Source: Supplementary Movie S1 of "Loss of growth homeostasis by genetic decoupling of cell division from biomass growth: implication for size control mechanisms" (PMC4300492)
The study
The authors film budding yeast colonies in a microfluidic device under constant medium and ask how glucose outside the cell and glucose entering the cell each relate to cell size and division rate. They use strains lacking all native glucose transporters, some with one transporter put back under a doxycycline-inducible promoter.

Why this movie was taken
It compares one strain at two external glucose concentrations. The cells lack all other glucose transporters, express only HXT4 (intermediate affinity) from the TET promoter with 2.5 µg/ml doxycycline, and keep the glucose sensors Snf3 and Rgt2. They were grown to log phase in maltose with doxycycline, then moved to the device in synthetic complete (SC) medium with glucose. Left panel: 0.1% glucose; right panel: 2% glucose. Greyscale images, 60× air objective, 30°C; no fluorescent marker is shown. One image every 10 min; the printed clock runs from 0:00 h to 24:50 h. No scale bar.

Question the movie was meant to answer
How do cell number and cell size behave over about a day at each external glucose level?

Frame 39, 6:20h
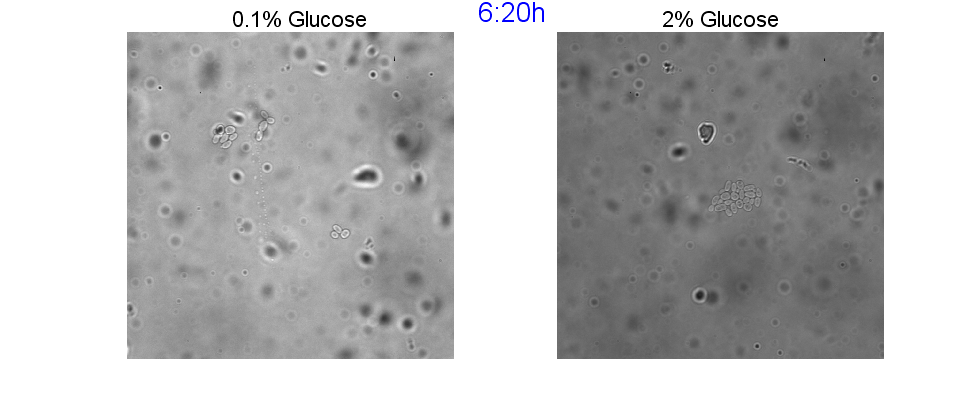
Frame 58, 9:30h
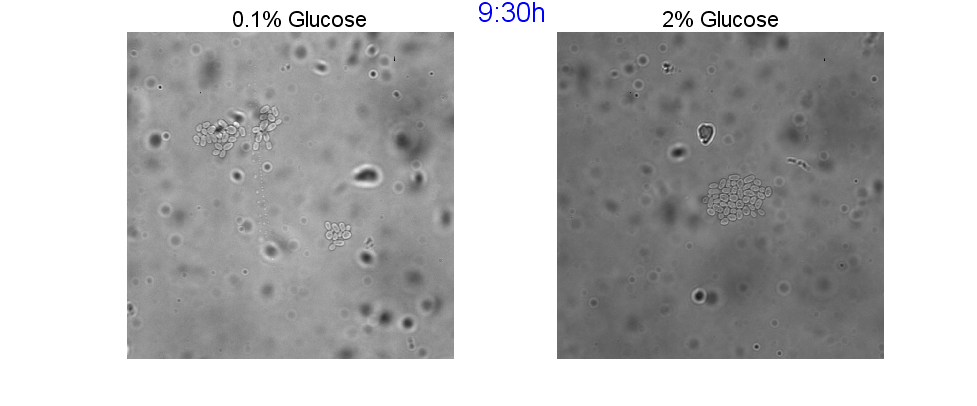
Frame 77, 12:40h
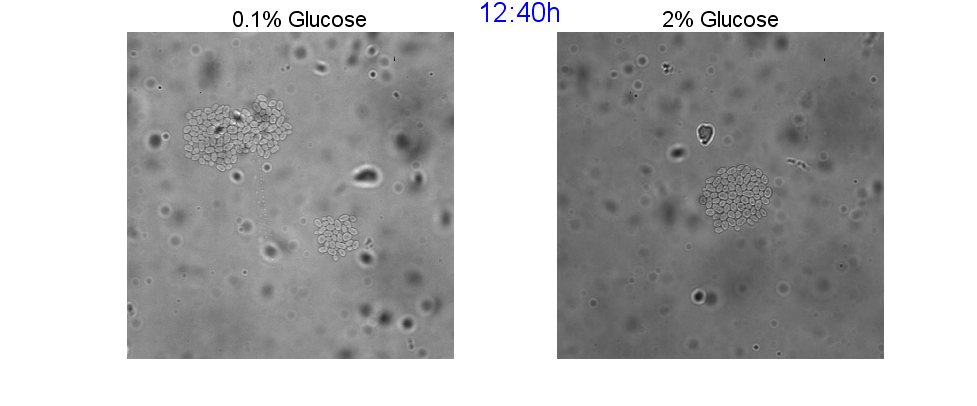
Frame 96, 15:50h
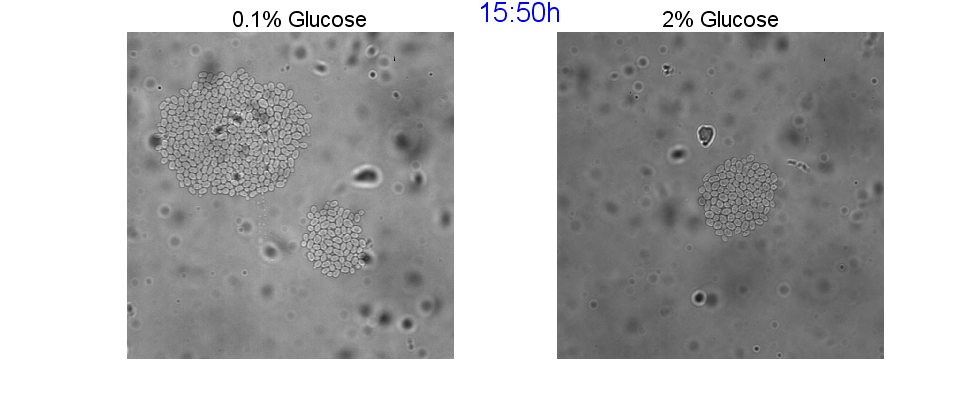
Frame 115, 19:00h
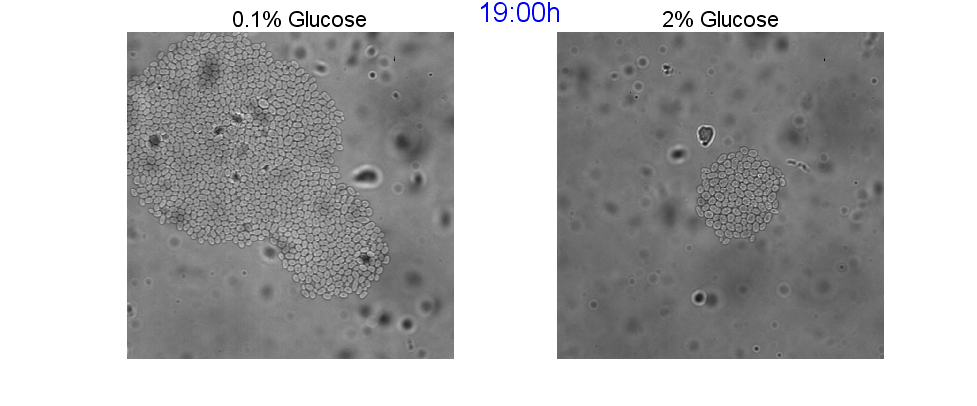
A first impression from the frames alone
The slowing 2% colony seems to grow linearly, as if its total growth capacity were fixed. The approximate counts in the notes (28, 50, 70-80, 100 and 130 bodies at 6:20, 9:30, 12:40, 15:50 and 19:00h) add about 20-30 bodies in every 3h10 interval. The reported area ratios, chained together, also give nearly equal steps until 24:50h. Late counts rise less than area, as expected if cells enlarge. The steadily lengthening doubling times may therefore come from one simple law: constant output shared among more cells. Glucose sensors normally act within minutes, so a delay of about 6h followed by linear growth suggests a slow variable. One guess is that little new functional Hxt4, or another factor inherited from maltose growth, reaches the membrane at 2%, so a fixed pool is diluted by division. Alternatives are a constant number of still-dividing cells among arrested ones, or sensor-driven restraint that happens to mimic a line. The slowing itself is the study's subject; the linear form is not explained by the background.

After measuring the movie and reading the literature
Slowing yeast colony grows in a straight line
After about seven hours in high glucose, one filmed yeast colony with a single type of sugar transporter stopped growing exponentially and added almost the same area every hour for the next 17 hours; why is not known.

Yeast carrying only the Hxt4 glucose transporter thrive at 0.1% glucose but slow at 2%. The question was whether the slowing colony adds constant total output. The cause was not tested: there are no data on Hxt4 protein or uptake, no lineage tree, and only one filmed colony.

In that colony (1 of 1), area enters a straight line at about 7 h and keeps it to the end, within 1.1%. Successive slopes barely change, and in 20 forecasts per area version the line came closest in 10 to 19, the exponential never. A Gompertz slowdown is nearly as good within the data and wins some forecasts. Cell counts are rougher, also permit saturation, and slow slightly late. I could not confirm that cells enlarge. The same recipe finds exponential growth in a sensorless 2% colony and, more noisily in the smaller of two, in 0.1% colonies, so the method does not make the line.

The second movie repeats the identical film, so there is no replicate. The paper's Fig 3B plots mean division rates for this condition. Integrated, my readings give nearly flat absolute output from 9 h, rising about 30% by 22 h; formally this is a power of about 1.3, a departure from a strict line.

Inner and outer halves of the colony grow equally after 10 h, which argues against rim-only growth. A fixed number of dividing cells among arrested ones is less likely but not excluded, because patches become uneven late.

A limiting factor that is inherited and diluted would give such a line; bacteria with a fixed genome copy number approach linear growth this way. A consumed reserve should plateau, as transporterless cells at 2% do. However, count curves of strains without any transporter also contain near-straight stretches, so the line may be only the middle of a gradual arrest. I rate these two about equally.

For Hxt4 itself the evidence is thin. Its transcript is high and similar at both glucose levels, and ribosomal, PKA and stress genes are near-equal too, but those time courses stop at 3 h, before the slowing. Related transporters are degraded at high glucose; Hxt4 was not measured.

The slowing is the paper's own finding. What remains new is a modest description: linear growth in one colony, roughly echoed by the published mean. Uptake and surface Hxt4 per colony over time, with and without sensors, and replicate growth curves would decide it.

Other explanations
(1) The line is the middle of a gradual slowdown towards type II arrest: ~40%, not separable from the best reading with one film. For: Gompertz nearly as good in-sample; counts allow saturation; Fig 1 count curves of strains with no transporter also have near-straight stretches. Against: early Gompertz and logistic fits usually undershoot the end (medians -1 to -4% and -5 to -10% for area). (2) A constant number of dividing cells among arrested ones: ~12%. For: patch growth is uneven late (10th-90th percentile 0.014-0.109 per h, frames 97-115; 10% of patches nearly static). Against: growth is spread evenly from centre to edge. The lineage test failed (tracking kept 2 cells), so it is not excluded. (3) Rim-only growth: <3%; inner equals outer. (4) Drift, display change or segmentation artefact: <3%; the recipe finds exponentials in controls. (5) Authors' view, sensor-driven biomass growth outrunning influx: compatible with the best reading and with (1); it does not by itself predict a line.

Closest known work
Nearest opened: PMC11666246 (passages): E. coli with a fixed genome copy number move from exponential towards linear growth as DNA is diluted. Same: fixed limiting factor gives linear growth. Differs: bacteria, within single cells, factor identified. Left as new: only the description that this one single-HXT4 colony at 2% grows linearly. PMC4300492 (source, opened): same colony and slowing; line not stated. PMC5575463 (opened, passages): Hxt2 and Hxt7 degraded at high glucose, Hxt1-7 said to be degraded according to glucose level; no Hxt4 measurement seen. PMC6211830 (opened, passages): maltose-era Mal proteins diluted over generations in glucose; about later lag. PMC6624017 (opened, passages): Hxt7 in yeast monolayers; nothing on Hxt4 dynamics returned. PMC3764109 (not opened, abstract only): theory of population size limited by dilution of a regulator.

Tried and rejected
First masks leaked into debris (14), replaced (19). First counts included halo slivers (26), re-counted (28). Cell tracking failed, keeping 2 cells (28), so no lineage; optical flow used instead (frame correlation 0.52-0.90 raised to 0.89-0.93; 33), though it underestimates area growth early (0.145 versus 0.179 per h). Movie S2 rejected as replicate: identical film (8). Withdrawn: my claim that loss of HXT4 transcription is excluded (40, 42, 43 show 3 h time courses). Searches 24, 25, 30-32, 35 and 36 returned no report of linear growth in single-HXT yeast.

